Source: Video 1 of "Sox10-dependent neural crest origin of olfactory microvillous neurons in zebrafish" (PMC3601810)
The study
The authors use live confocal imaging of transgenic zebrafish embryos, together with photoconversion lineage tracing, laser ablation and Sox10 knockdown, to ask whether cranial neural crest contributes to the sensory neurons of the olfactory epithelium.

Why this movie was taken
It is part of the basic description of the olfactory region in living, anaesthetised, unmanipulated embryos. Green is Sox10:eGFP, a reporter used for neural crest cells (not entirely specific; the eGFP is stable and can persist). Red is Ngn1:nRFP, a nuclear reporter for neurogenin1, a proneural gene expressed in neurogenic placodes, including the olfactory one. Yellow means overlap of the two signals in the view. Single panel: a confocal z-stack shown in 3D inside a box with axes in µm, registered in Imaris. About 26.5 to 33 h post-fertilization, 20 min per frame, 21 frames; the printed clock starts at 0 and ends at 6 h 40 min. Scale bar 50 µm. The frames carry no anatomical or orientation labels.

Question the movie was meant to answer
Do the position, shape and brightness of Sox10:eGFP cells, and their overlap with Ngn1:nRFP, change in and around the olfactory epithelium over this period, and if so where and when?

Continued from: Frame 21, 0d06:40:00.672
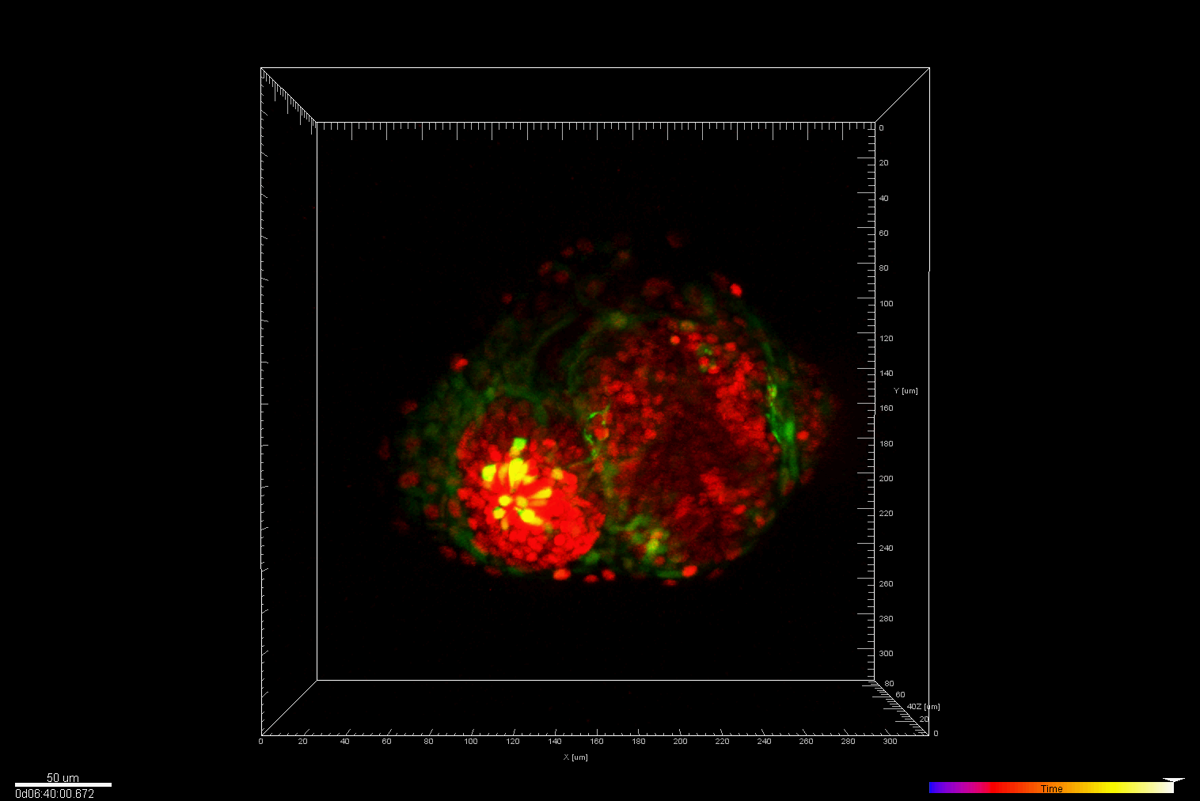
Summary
In the zebrafish olfactory placode, Neurogenin1 drives progenitors toward neuronal fate while cranial neural crest packs around the epithelium. At 0 h, Ngn1:nRFP fills both placodes, Sox10:eGFP cells largely surround them, and overlap is sparse and faint. By 2 h, about nine cells in the larger placode carry Sox10:eGFP among the Ngn1:nRFP nuclei, four or five of them bright. They keep their arrangement and brighten as more appear by 4 h. They taper from about 3 h 40 min, earlier in the smaller placode (2 h 40 min), and by 6 h to 6 h 40 min their narrow necks converge on one centre. Known olfactory neurons reach the apical surface in this way, so these are probably immature sensory neurons. A thin fibre links them to the placode-brain cleft from 2 h 40 min, probably an axon.

Outside, crest is more mobile: one bright cell apparently crawls into the cleft between the smaller placode and the brain (2 h 20 min to 3 h 20 min), stalls, rounds at 5 h, and is followed by two bodies by 5 h 40 min. The smaller placode gains mixed-signal cells by 2 h but fades after 4 h, as do both medial clusters and the surrounding crest, probably through tilt or drift.

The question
Partly answered. Position, shape and brightness all change. Overlap rises inside the larger placode, from sparse at 0 h to established at 2 h, more numerous at 4 h and a bright, tapered group at 5 h to 6 h 40 min. In two cells followed, Sox10:eGFP roughly tripled in 2 h while Ngn1:nRFP rose only about 1.3-fold and eGFP in the placode around them did not rise, so orientation alone cannot explain the gain. Outside, Sox10:eGFP cells elongate and shift along the clefts (2 h to 4 h), and the crest sheet dims steadily. The smaller placode shows early overlap and tapering; its later loss isn't interpretable. No cell is seen entering the epithelium, but entry in depth would be hidden, so the movie neither proves nor excludes crest origin. Projected overlap also needs checking in single optical sections.

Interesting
1. Double-labelled cells brighten in place. Placodal progenitors may switch on the Sox10 reporter, or earlier immigrants may accumulate eGFP. In-place brightening is fairly certain; the cause is disputed, since backtracking traced such cells to preplacodal ectoderm (PMC5749950). Photoconvert crest or placode cells before 24 h, track them continuously, and detect sox10 transcripts by in situ hybridisation.

2. These cells taper toward a shared centre, suggesting coordinated polarisation at the future olfactory pit, while fine fibres on their brain side converge on the cleft and beaded processes run on along the brain. Olfactory axons take such a route (PMC11666240). I am fairly confident of the geometry, less so of dendrites and axons, because crest lies at the same spot. Membrane labelling with ZO-1 and axonal markers would test it, and Trpc2 or OMP reporters would show neuronal subtype.

3. The cleft may act as a corridor that guides crest cells along the placode while keeping them out. One cell advances, pauses, rounds and may divide. Confidence is moderate for movement, low for guidance or division. Laminin imaging, Cxcr4b/Cxcl12a perturbation, a nuclear label and shorter frame intervals would help.

